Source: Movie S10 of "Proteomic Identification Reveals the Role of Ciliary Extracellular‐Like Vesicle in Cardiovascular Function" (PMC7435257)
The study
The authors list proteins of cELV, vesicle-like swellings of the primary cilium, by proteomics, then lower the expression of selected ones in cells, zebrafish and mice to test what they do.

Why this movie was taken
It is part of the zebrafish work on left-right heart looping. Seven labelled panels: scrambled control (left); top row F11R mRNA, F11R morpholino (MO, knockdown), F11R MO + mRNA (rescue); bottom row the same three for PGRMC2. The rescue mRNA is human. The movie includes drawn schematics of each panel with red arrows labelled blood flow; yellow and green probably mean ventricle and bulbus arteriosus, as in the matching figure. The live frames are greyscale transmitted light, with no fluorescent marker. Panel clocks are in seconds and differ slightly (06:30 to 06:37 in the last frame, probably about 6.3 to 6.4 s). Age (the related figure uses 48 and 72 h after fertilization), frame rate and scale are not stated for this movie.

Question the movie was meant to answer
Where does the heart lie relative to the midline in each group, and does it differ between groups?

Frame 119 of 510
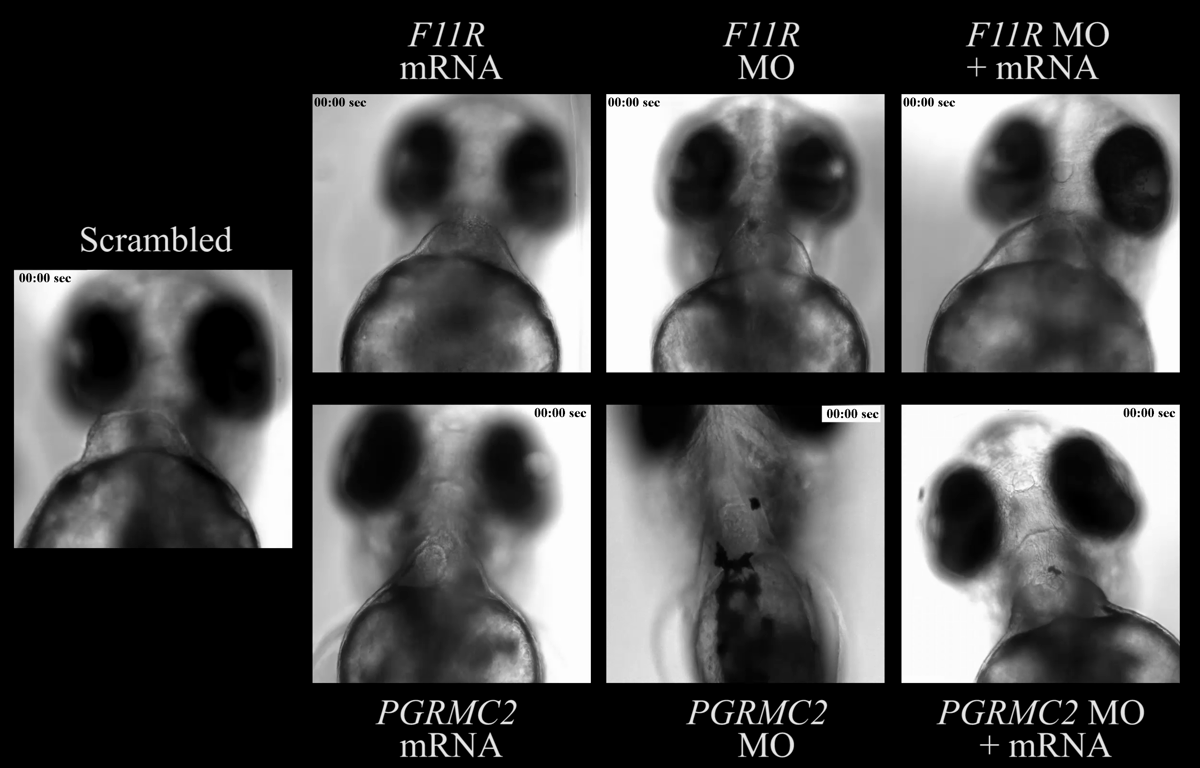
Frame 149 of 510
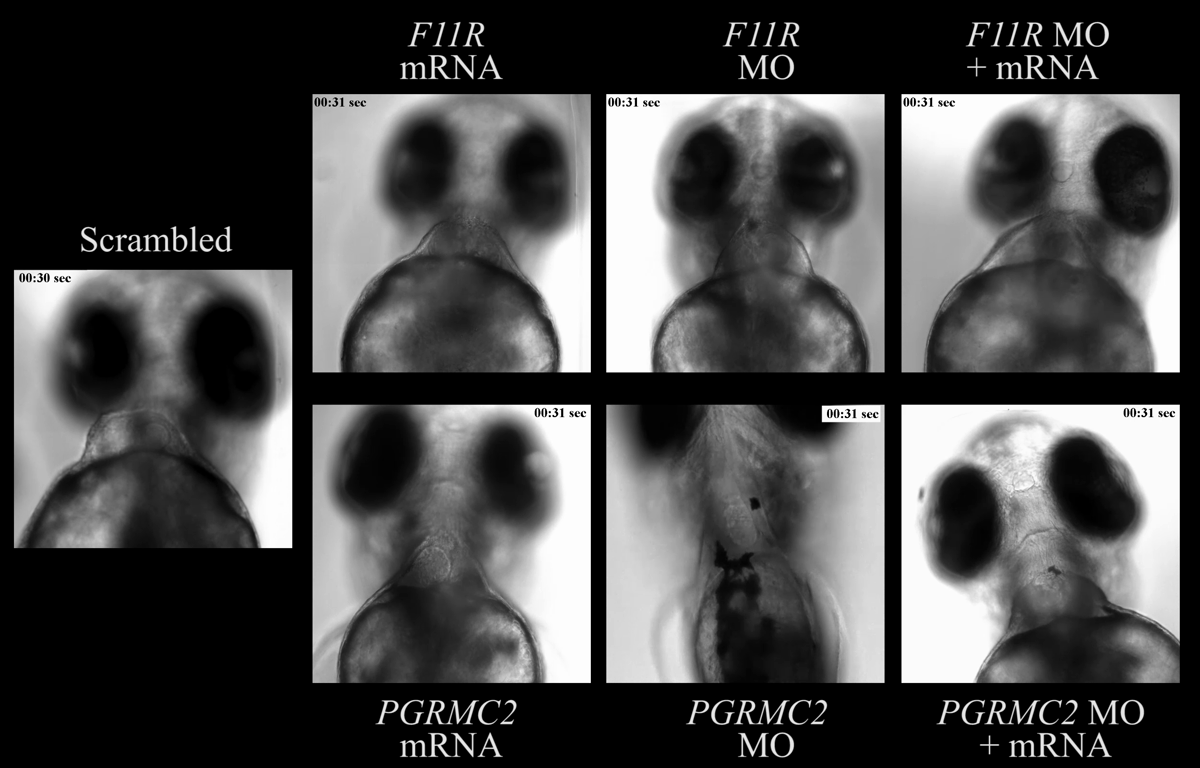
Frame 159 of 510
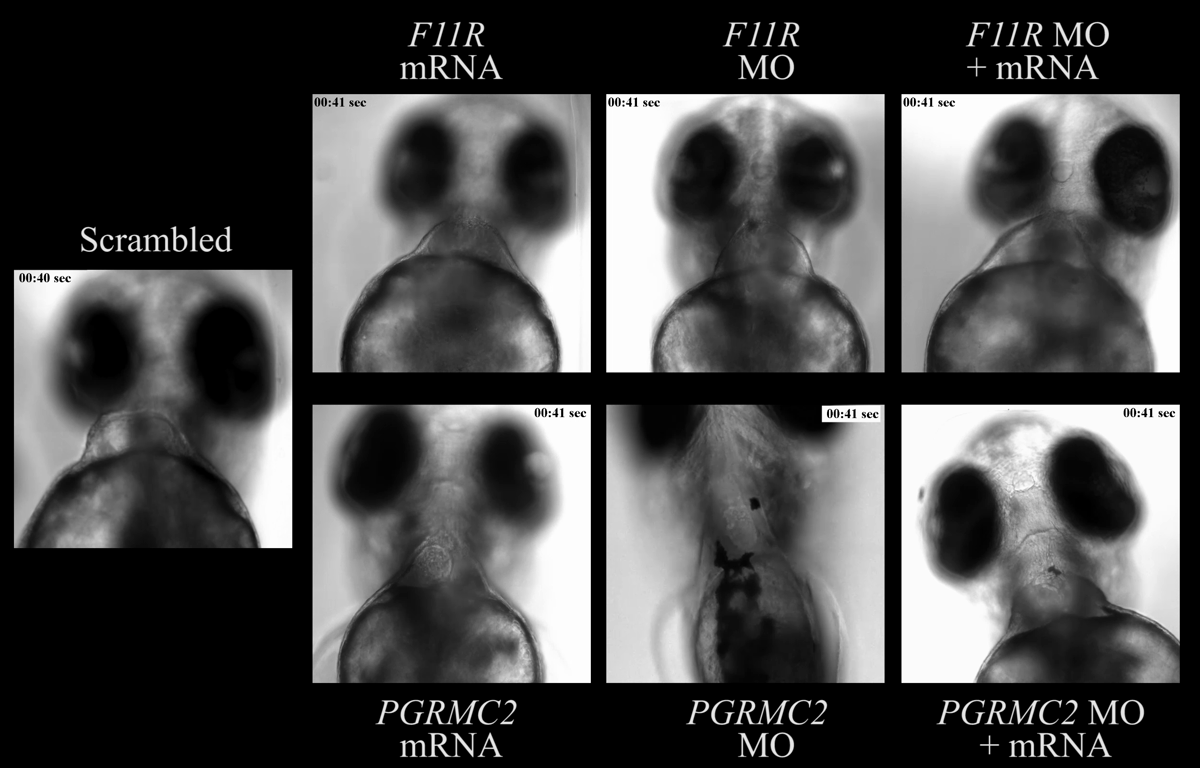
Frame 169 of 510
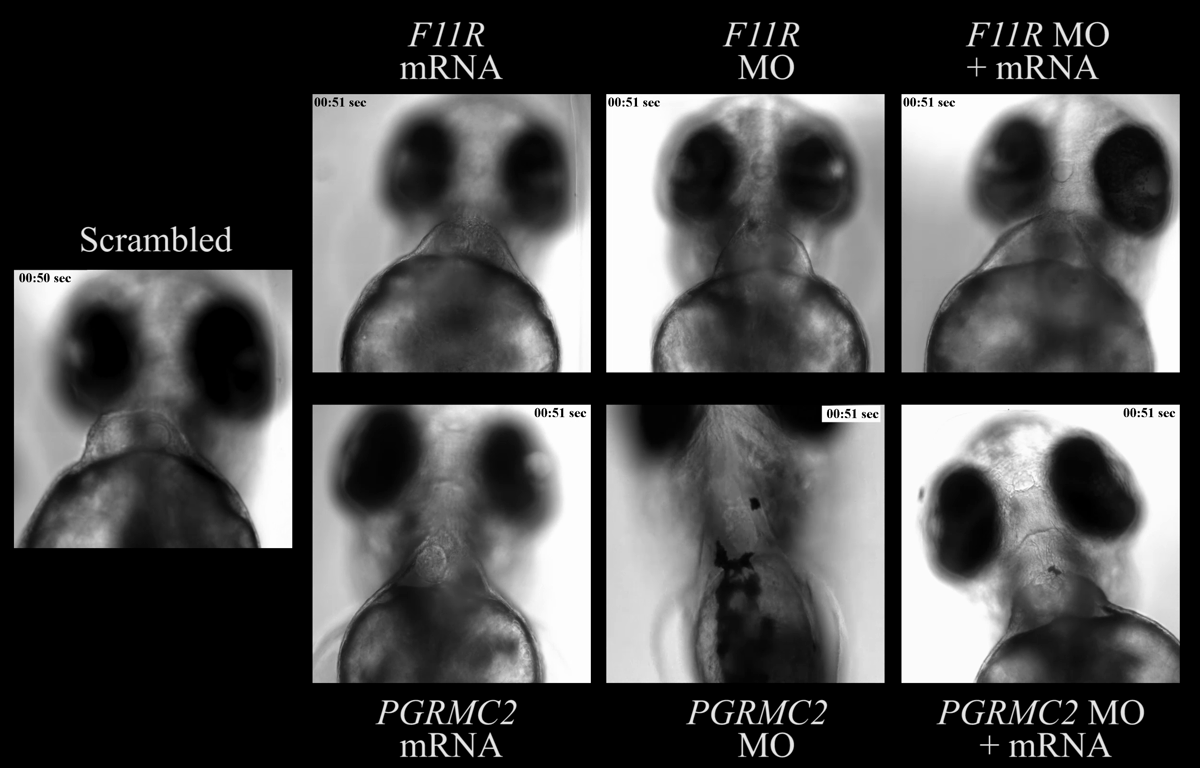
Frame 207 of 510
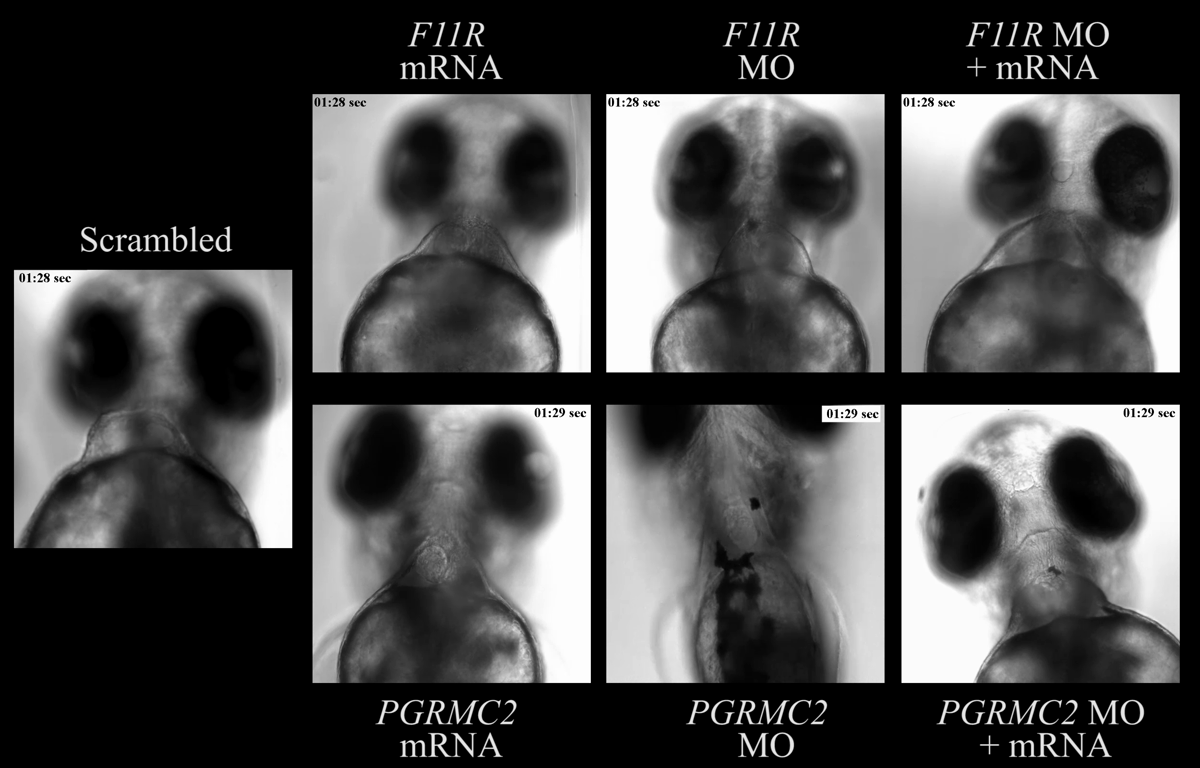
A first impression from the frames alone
Several independent features suggest the only 'middle' heart is in an older larva than the comparison embryos. The PGRMC2 knockdown embryo shows a fan of fine pale fibres converging between the eyes (probably jaw or hyoid muscle), large melanophores over a narrow yolk, a mesh-like ventricle surface and pale curved outlines beside the trunk that could be pectoral fins or fin-base skin. The fibre fan and curved outlines are not explained in the notes. The control and F11R embryos instead have a broad round yolk and little pigment there. In zebrafish generally, head muscle, pectoral fins, trabeculae and yolk use all advance with age, and later hearts can show ventricle and bulbus nearly in line from below. The group difference could therefore be partly or wholly one of stage. It does not look like simple delay.

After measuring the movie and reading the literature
"Middle" heart fish looks older than its controls
In this movie the one zebrafish scored as having an abnormal, centred heart jerks its eyes and has a narrow yolk, dark pigment and a fibrous throat, suggesting it is about three days old or more while the scrambled and F11R fish look about two days old, but whether age caused the heart score is untested.

Whether age caused this heart score cannot be tested from the files: there are no recorded ages, no stage-matched siblings and no chamber marker. What can be tested is whether the fish differ in stage, and they appear to.

One of seven fish, the PGRMC2 knockdown, is scored 'middle'. It alone combines a fan of throat fibres, branched pigment over the yolk and pale outlines beside the trunk. Calling these jaw muscle and fins is anatomical inference. Its yolk is at most 0.71 of the eye-to-eye width, against 1.07-1.21 in five of five comparable fish.

It is also the only one of seven to jerk its eyes. At frames 329-334 both eyes shift the same way by about 5 and 10 pixels while pigment and trunk stay still; both eyes of the other six show no such step. The event is single, but appears in Movie S12 as well, apparently the same clip. Tilt-evoked eye movements are absent at 60 hours and common at 72 hours (PMC2941499). The scrambled and three F11R fish resemble the paper's 48-hour side views; stillness over seconds does not prove youth. PGRMC2 mRNA and rescue look intermediate. The scrambled clip is reused from Movie S9.

The step from age to heart position is weak. Beating patches lie nearly level in five of five measurable other S10 fish and at 48 degrees in the PGRMC2 knockdown, but both of its patches fall within the ventricle area, so this may be wall motion. The patch in front is faint. In Movie S9 a second PGRMC2 'middle' fish has jaw lines and pigment, but a rounder yolk, no eye jump and patches side by side at 10 degrees, like fish labelled left or right. That counts against the idea that older fish simply look in line, and it also leaves the basis of that fish's score unclear. The paper's counts, 22 of 50 against 0 of 60, remain unexplained by one panel.

Ages of the filmed fish are not given in the legends, Methods or figures I read, and Figure 4b uses this fish as its example. The verdict is narrow: a probable, unreported stage mismatch in one representative panel, a new case of a known concern. Its effect on heart scoring is untested. Scrambled and knockdown siblings at 48 and 72 hours or later, chambers labelled and viewed from the same side, would decide it.

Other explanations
A. Real effect of PGRMC2 loss on heart position, with an incidental age difference: about 0.4. For: 22/50 against 0/60, rescue 3/50. Against: no stage-matched control in the movie. A remaining share of about 0.3 is that the 'middle' label reflects viewing angle, chamber choice or scoring rather than either: the S9 'middle' fish measures like the left-scored ones, although my axis test does not give chamber identity or midline position. B. Same age, with knockdown thinning the yolk and advancing pigment, muscle and eye control: about 0.07; the dark slender 72 h PGRMC2 MO in Figure 4a is for it, the round-yolk 48 h one against. C. Magnification or roll alone: about 0.03; yolk-to-eye ratio removes scale and framing cannot move eyes. D. Codec or drift as the source of the eye jump: about 0.02. E. The other fish could be older but still, or anaesthetised, during a few seconds: possible, and it weakens the eye test (one event) but not the yolk test.

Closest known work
Nearest: PMC2941499 (opened): eye movements absent at 60 hpf and present at 72 hpf. Same marker; differs in being tilt-evoked and not used to judge a knockdown comparison. PMC5050213 (opened): spontaneous saccades with drift back at 5-6 dpf. PMC8354640 (opened): normal looping in the 48 h heart; passages read do not test later ventral views. PMC13195751 (opened): ventral aorta paired at 48 hpf, midline by 72 hpf. PMC11390542 (opened): same proteins in cells, no fish staging in passages read. PMC10602791, PMC10442596 (abstracts only): automated staging because delay often accompanies treatment. What is left as new: this particular published comparison appears to pair an older knockdown fish with younger controls; the general concern is known.

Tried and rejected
Heart rate from frame clocks: panel playback differs. Chamber identity from phase: not possible. First centroids for PGRMC2 MO lay 16 px apart sideways, against in-line; the smoothed axis gave 48 deg but both patches sit in the ventricle area. Axis test failed in scrambled (S9 and S10) and TFRC. Right yolk edge of PGRMC2 MO ambiguous with fin. First template match returned nothing, redone. No eye jump in the seven S9 panels measured (block steps up to 4.1).

